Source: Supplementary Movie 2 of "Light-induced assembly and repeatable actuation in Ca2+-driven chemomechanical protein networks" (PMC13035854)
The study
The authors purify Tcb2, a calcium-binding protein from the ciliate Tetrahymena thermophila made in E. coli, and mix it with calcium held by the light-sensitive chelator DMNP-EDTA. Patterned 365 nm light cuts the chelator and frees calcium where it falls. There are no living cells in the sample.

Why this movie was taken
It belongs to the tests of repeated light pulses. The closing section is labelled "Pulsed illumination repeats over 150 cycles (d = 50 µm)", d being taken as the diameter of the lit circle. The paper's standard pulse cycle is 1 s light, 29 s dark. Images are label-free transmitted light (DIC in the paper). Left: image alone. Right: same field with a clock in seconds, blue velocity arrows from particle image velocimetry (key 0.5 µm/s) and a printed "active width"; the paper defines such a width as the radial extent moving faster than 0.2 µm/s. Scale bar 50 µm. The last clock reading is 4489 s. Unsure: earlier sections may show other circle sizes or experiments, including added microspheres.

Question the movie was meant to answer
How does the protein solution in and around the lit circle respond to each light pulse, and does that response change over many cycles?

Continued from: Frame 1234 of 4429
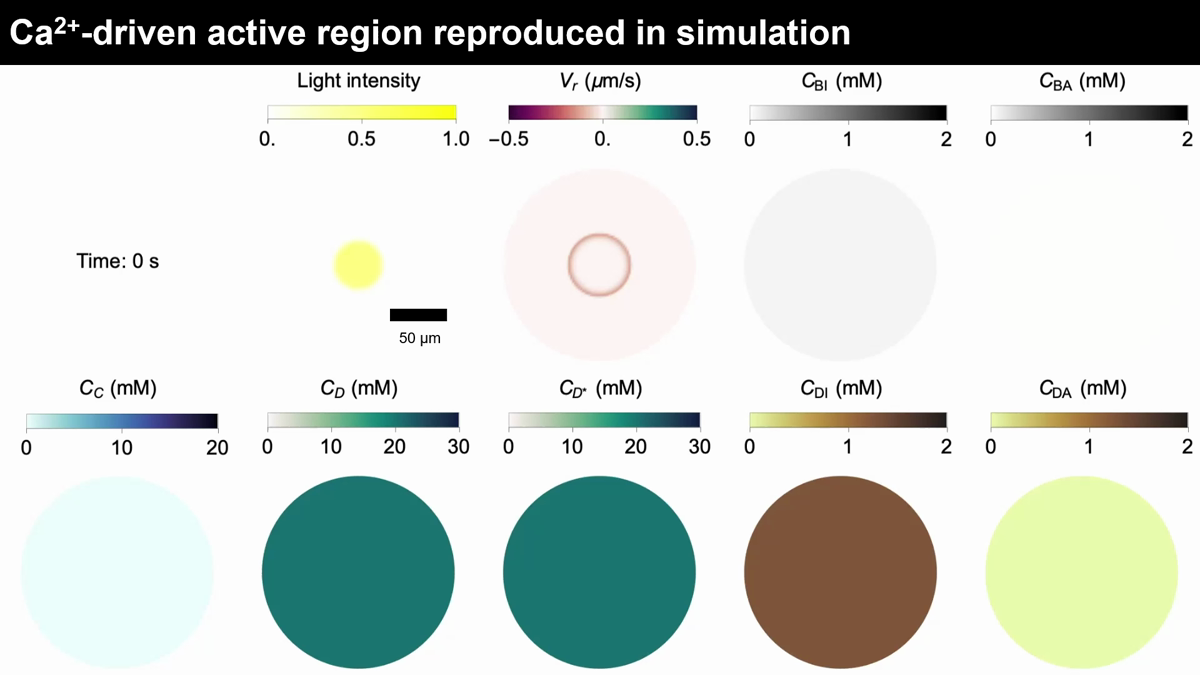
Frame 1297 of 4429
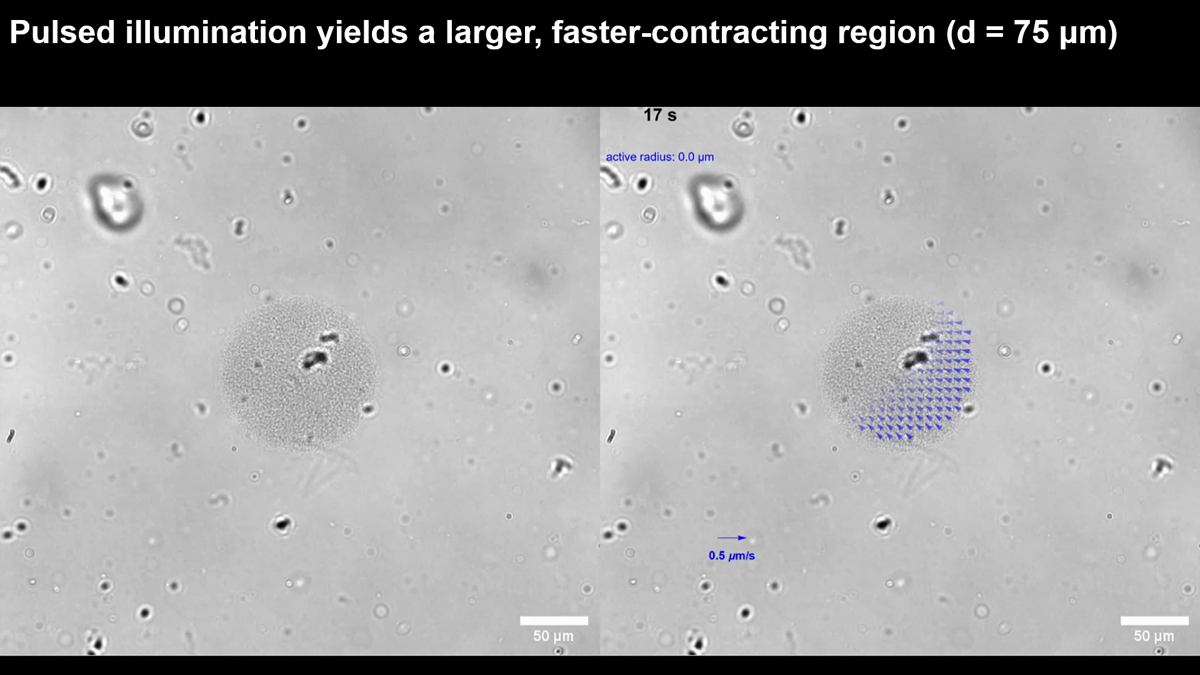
Tcb2 has already assembled into a granular network about 115 µm across by 17 s in this pulsed sample. If the standard cycle applies here, one second of light or little more made it, so a brief calcium burst is enough to drive assembly. The pulse times are not shown, so the network may be only seconds old and its lifetime is unknown. In other work, the briefest pulses gave networks that began to fall apart once the light ended, while somewhat longer ones gave networks that lasted [PMC12661445].

The network is about 1.5 times the stated 75 µm circle, but no lit area is drawn here, and the circle in the continuous test did not match its own scale bar. Whether it reaches beyond the light is therefore open.

The network is moving only weakly. Short arrows, well under the 0.5 µm/s key, cover just one side of the disc, and the printed active radius is 0.0 µm. This lopsided drift is not the ring of inward motion seen under continuous light, and could reflect uneven residual contraction, relaxation or anchoring at the dense clump inside. The title's larger, faster contraction is still untested.

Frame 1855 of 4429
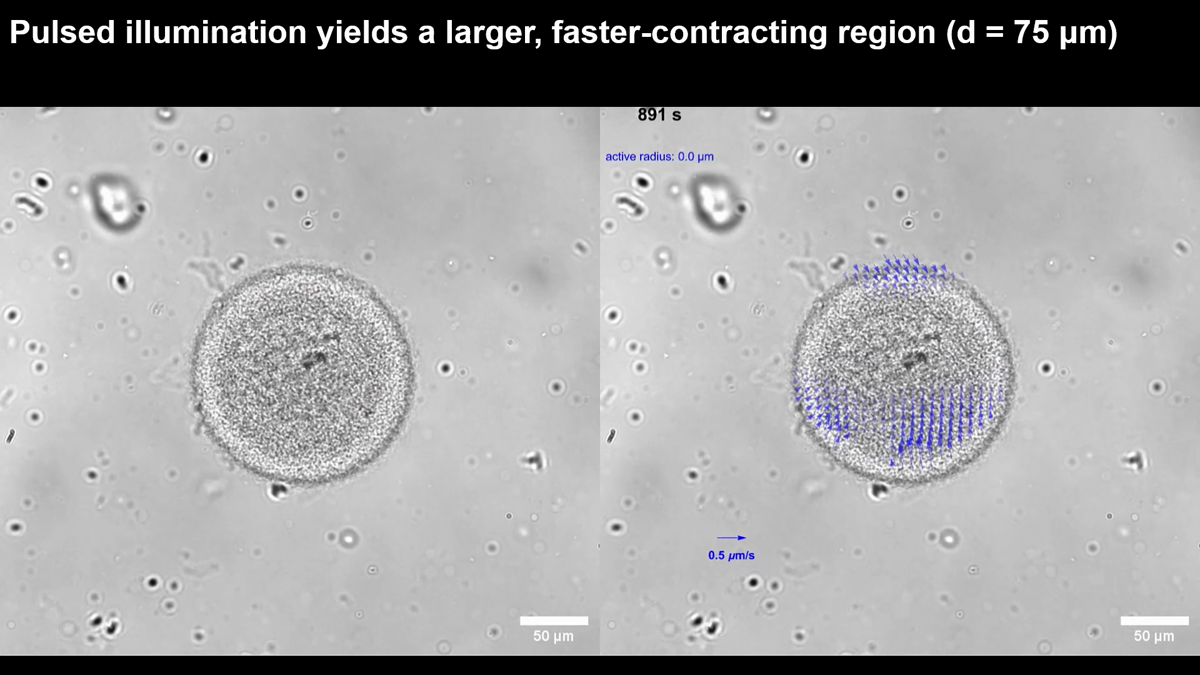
Each early pulse builds a Tcb2 network that then disappears, so assembly is at first almost fully reversible within a cycle. The disc is gone by 29 s, back at 81 s, gone again by 93 s, back at 143 s and only a faint patch at 157 s. Chelator probably recaptures the calcium within seconds, so my doubt about dark recovery, drawn from the long exposure, was too broad. The peaks also grow: the disc is about 140 µm across at 169 s.

After about 200 s a residue survives each dark phase, and from about 300 s the network persists throughout. Surviving network may seed the next round, or free chelator may be running down. The disc reaches roughly 165 µm by 891 s, about 1.35 times the lit area as drawn, and a distinct rim sharpens from about 560 s.

Motion comes in brief bursts, for instance at 233, 385, 651 and 891 s, with near-stillness between. Their spacing fits a cycle of about 30 s. Directions are mixed, part outward and part one-sided drift, so regular inward contraction is not shown yet.

Loose clumps on all sides move 15–60 µm toward the disc, from as far as about 240 µm out, while others, probably stuck to glass, stay put. That is net inward transport well beyond the network, through pull or fluid flow.

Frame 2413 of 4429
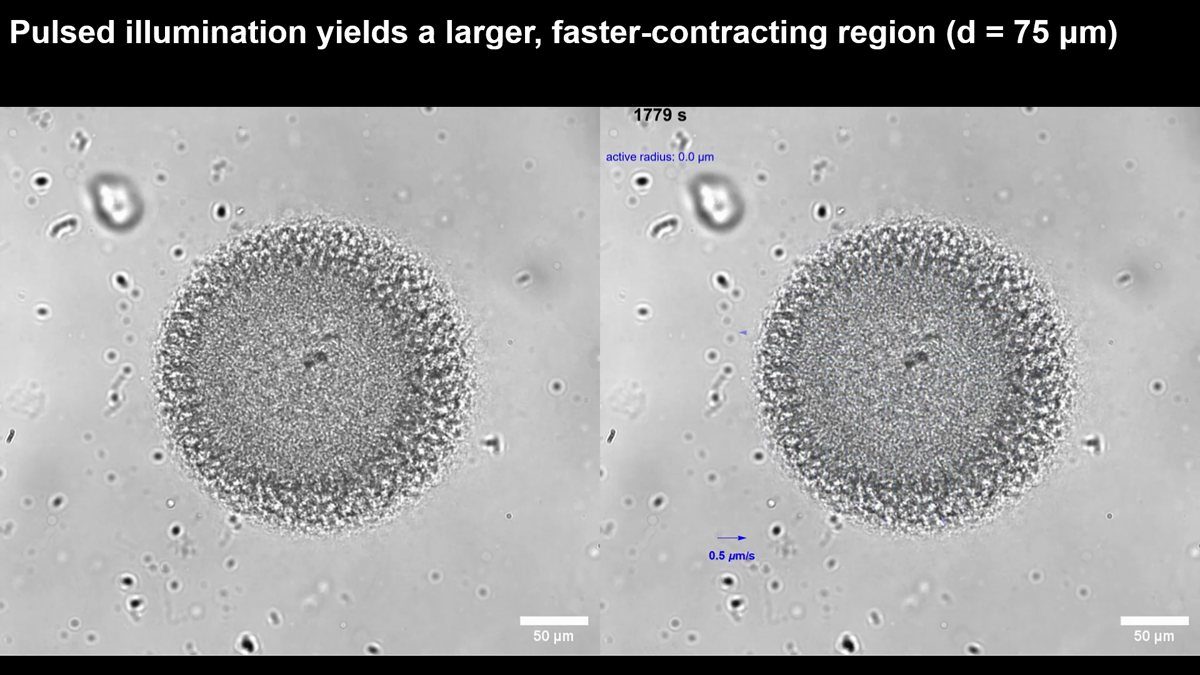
The Tcb2 network now contracts in brief bursts that recur through this interval. At 1043 s nearly the whole disc moves outward, at up to about 0.5 µm/s. In bursts from 1195 s, including 1347, 1499, 1589 and 1741 s, the outer half moves inward at roughly 0.3 µm/s and the core moves less. Between bursts the network is nearly still. The printed active radius reaches 77 µm at 1043 s and mostly 45–56 µm later. A larger moving region is therefore shown; a faster one is not, since continuous light gave similar speeds at 7 s. The outward burst may be a different moment of the pulse, or recoil.

The network also widens, from about 165 to 230 µm, roughly twice as fast as between 295 and 891 s. That fits free chelator being progressively used up, so each burst of calcium reaches farther before capture. A clump beside the disc stays put as the rim grows over it, so the edge advances by recruiting protein. Loose clumps all around drift 20–60 µm inward, so pull or flow reaches far beyond the network.

From about 1300 s the rim coarsens into clumps and radial ridges, while the interior stays fine-grained. Repeated inward pull may bundle newer network; local condensation is an alternative.

The drawn light appears every 30 s exactly, while the bursts recur about every 30.2 s, so the overlay probably does not mark each true pulse.

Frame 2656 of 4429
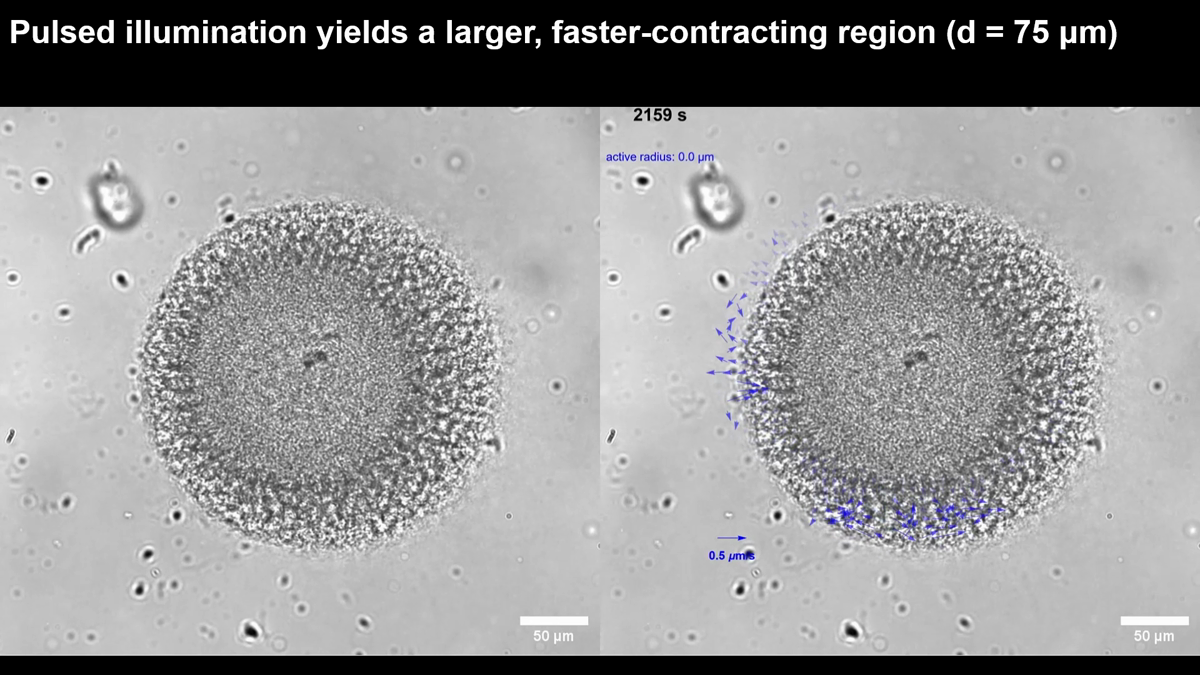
The Tcb2 network still contracts in brief bursts after more than 70 cycles, and the pull has not weakened. At 1829, 1981 and 2133 s the outer network moves inward around most of its circumference at about 0.4–0.5 µm/s, if anything faster than the roughly 0.3 µm/s of earlier bursts. At 1829 and 1981 s the fine-grained core moves outward at the same time, so the two flows meet in a ring near the inner edge of the clumped rim. The core may recoil or be stretched as the more recently built rim shortens hardest. At 2133 s the core is almost still. The printed active radius is 69 and 52 µm in the last two bursts but only 2 µm at 1829 s, so it is an uneven guide.

Between bursts the arrows are few and scrambled, probably local rearrangement or tracking error. The drawn light at 1905 s falls in such a quiet spell, but its timing has drifted from the bursts, so it does not show that force lags calcium.

The network does not shrink overall, so each pull is probably followed by recoil or regrowth. By 2159 s it has widened from about 230 to 265 µm, mostly by thickening of the clumped rim, which now reaches a stationary clump. Loose clumps on all sides drift about 10–35 µm inward in 380 s, faster than in earlier intervals, so transport toward the network is strengthening.

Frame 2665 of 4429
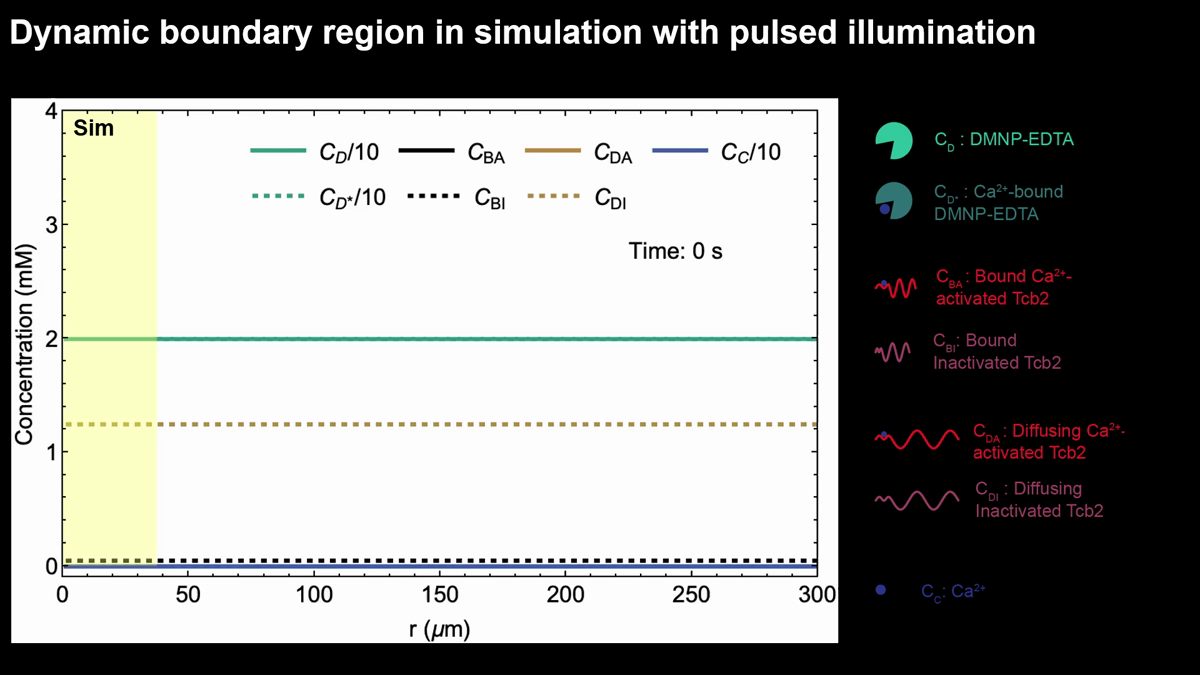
The calculation resets to an unpulsed solution, so this frame sets out what repeated calcium bursts will act on and shows no response yet. Nearly all Tcb2 is diffusing and calcium-free (about 1.25 mM), roughly 0.05 mM is bound but inactive, and free calcium and activated Tcb2 are essentially zero. The model therefore matches the start of the pulse series, not the 265 µm network the sample had reached. Its light ends near 37 µm from the centre, which agrees with the stated 75 µm circle. The circle drawn on the sample is sharp-edged and about 120 µm wide by its bar, so a mismatch in the printed scale is likely.

The "dynamic boundary" in the title probably means that edge Tcb2 is switched on by each burst and off again as chelator recaptures calcium, instead of staying active as under continuous light. If my depletion idea is right, free chelator should fall cycle by cycle and activation should reach farther. This key again calls C_D plain DMNP-EDTA and C_D* the calcium-bound form, so my label-swap suspicion stands until the curves move.

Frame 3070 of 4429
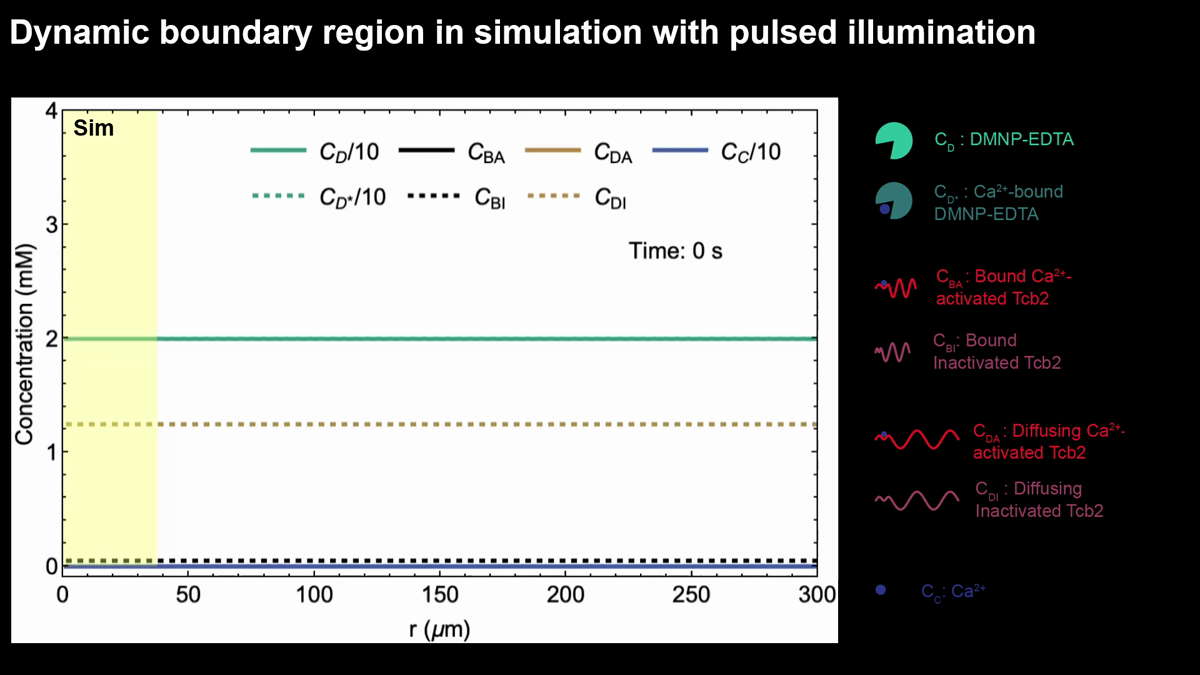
In the calculation, each calcium burst switches Tcb2 network on well beyond the light, and chelator recapture switches it off from the edge inward. At 92 s free calcium is near 10 mM at the centre and active bound Tcb2 reaches about 82 µm; by 142 s both are gone. About 1 mM inactive Tcb2 stays bound inside and about 0.6 mM diffuses freely, so here inactivation also releases a share, and my "without disassembly" reading was too strong.

Free chelator falls steadily, at 100 µm from about 10 mM at 42 s to 2–3 mM at 250 s, while loaded chelator keeps refilling. If cycles last 30 s, active core survives 20 s after a later pulse (200 s) but not 22 s after an earlier one (142 s), suggesting slower shutdown. The gap in bound Tcb2 moves from about 75 to 92 µm, consistent with a front that advances as buffering fails. The solid chelator curve again behaves as the loaded form, against its key. The final state is the clip restarting, not recovery.

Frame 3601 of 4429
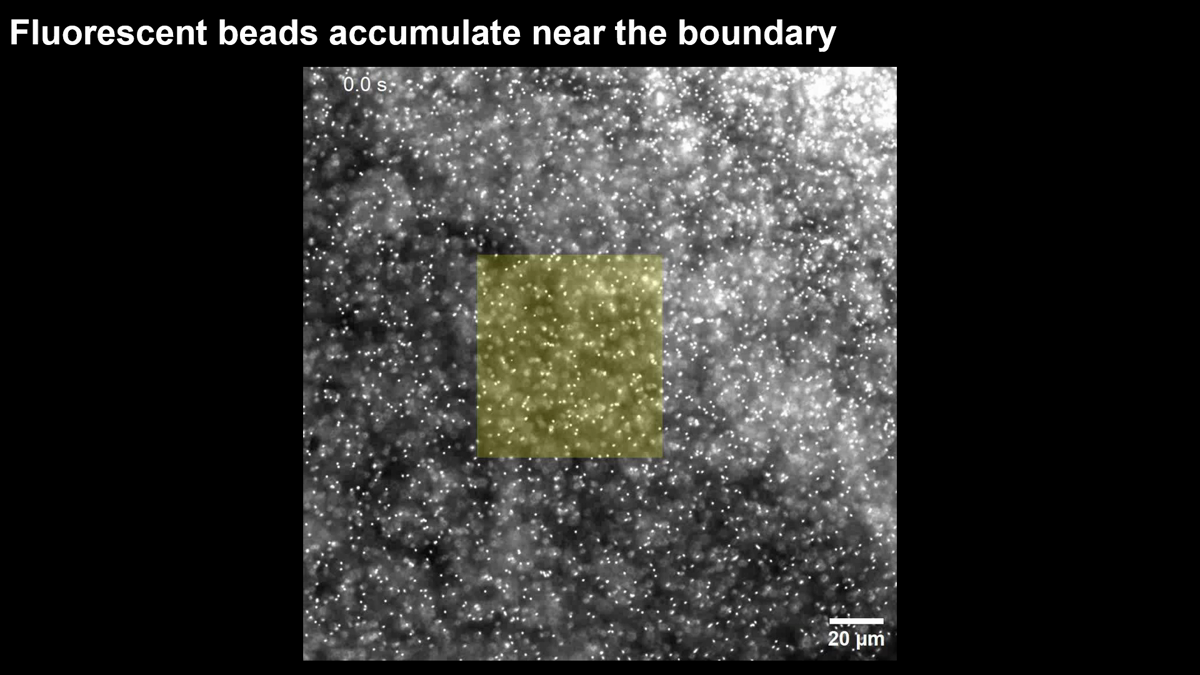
In the calculation, repeated calcium bursts make the Tcb2 network alternate between contraction and recoil. At 4 s a ring at the edge of the activated disc moves strongly inward; by 10 s the core still contracts while the switched-off annulus moves outward; by 22 s only weak outward relaxation remains. The alternation repeats to about 300 s, with inward motion again at 92, 156 and 244 s and outward motion at 86 and 142 s. As free chelator runs down, the active disc grows and the later core is still on at 294 s. At 118 and 270 s the interior moves outward while the rim is pulled in, like the opposed flows in the real network at 1829 and 1981 s. This supports recoil of older network overlapping with a new pull at the rim.

The movie then turns to a separate test, in which Tcb2 shares the solution with fluorescent beads. At 0.0 s beads lie scattered inside and outside a lit square of roughly 70–75 µm, with no ring or gap. They are already denser over haze on one side, so later accumulation must be judged against this start. Beads neither bind calcium nor polymerise, so a bead-rich rim would favour transport over Tcb2 recruitment alone. Even so, they could be pulled by network, carried by fluid, or captured by sticking to protein. Bead fluorescence does not show Tcb2 itself.

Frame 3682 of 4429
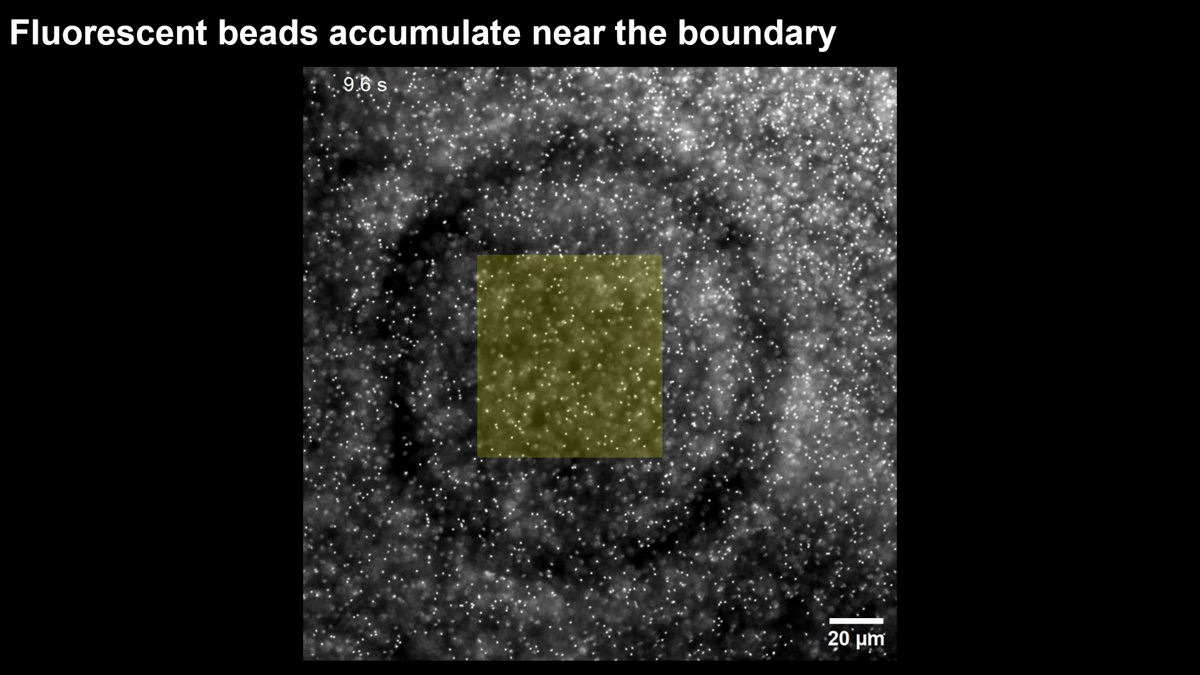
Calcium release has triggered a fast mechanical response that carries beads as well as protein. A ring partly cleared of bead haze appears between 0.8 and 3.4 s, is distinct by 5.8 s, then deepens in place. It is centred about 72 µm out, some 35 µm beyond the lit edge, and is nearly round although the light is square, as expected if diffusing calcium sets the boundary.

Beads inside the ring move inward, fastest between about 2 and 4.6 s at roughly 0.3–0.5 µm/s, then stop. Inward motion starts later farther out: near 100 µm it peaks at 3.4–4.6 s at about 0.8 µm/s, and by 7–10 s it survives only beyond about 100 µm. A zone of pulling therefore travels outward, probably with the calcium front. The gap fits contracting Tcb2 network drawing its trapped beads away from what lies outside, as the model predicted.

Haze brightens modestly on both sides of the gap, by about a tenth inside and a fifth outside around 3–5 s. The outer band fits beads arriving from farther out and slowing there. Because beads do not bind calcium, this favours transport over recruitment alone, but not network pull over dragged fluid or vertical movement.

The inner band later fades with overall fluorescence, possibly by bleaching, so lasting accumulation is less clear than clearance. Some sharp beads remain in the gap and hardly move, perhaps stuck to glass.

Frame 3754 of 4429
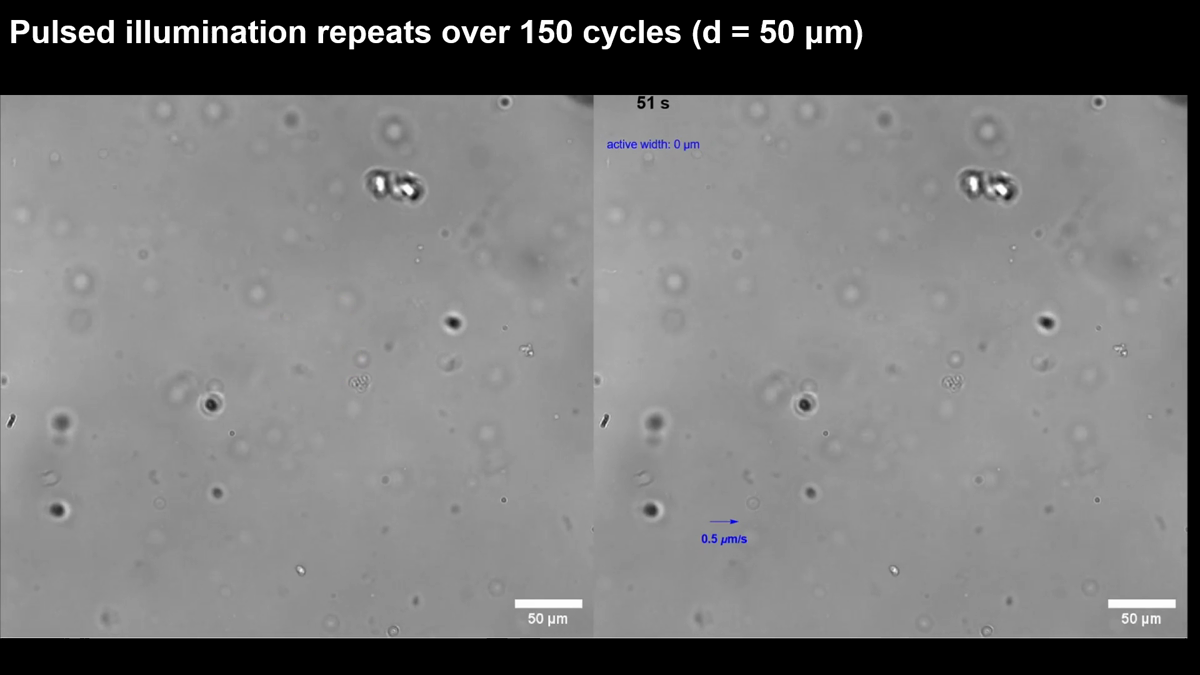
Tcb2 shows no assembled or contracting network at 51 s in this new sample, which the movie calls a fatigue test. The solution contains no granular disc or rim and no velocity arrows are drawn, in agreement with the printed active width of 0 µm, a readout that has missed motion before.

If the 150 cycles of 30 s fill the 4489 s clock, one or two pulses may already have come, but no light is drawn, so where this instant falls in the cycle is unknown. Early networks in the 75 µm pulse series vanished within a dark phase, so a disc may have formed and dissolved already. The 50 µm circle has less than half the area of the 75 µm one, so each pulse probably frees less calcium and fresh chelator may recapture it even sooner. A delayed first pulse, or network too sparse for DIC, is also possible.

Fatigue here would mean spent caged calcium or jammed, depleted Tcb2, not lack of ATP; losing free chelator could instead enlarge the response. The scattered clumps, including a small granular one near mid-field, are probably old aggregates and possible tracers.

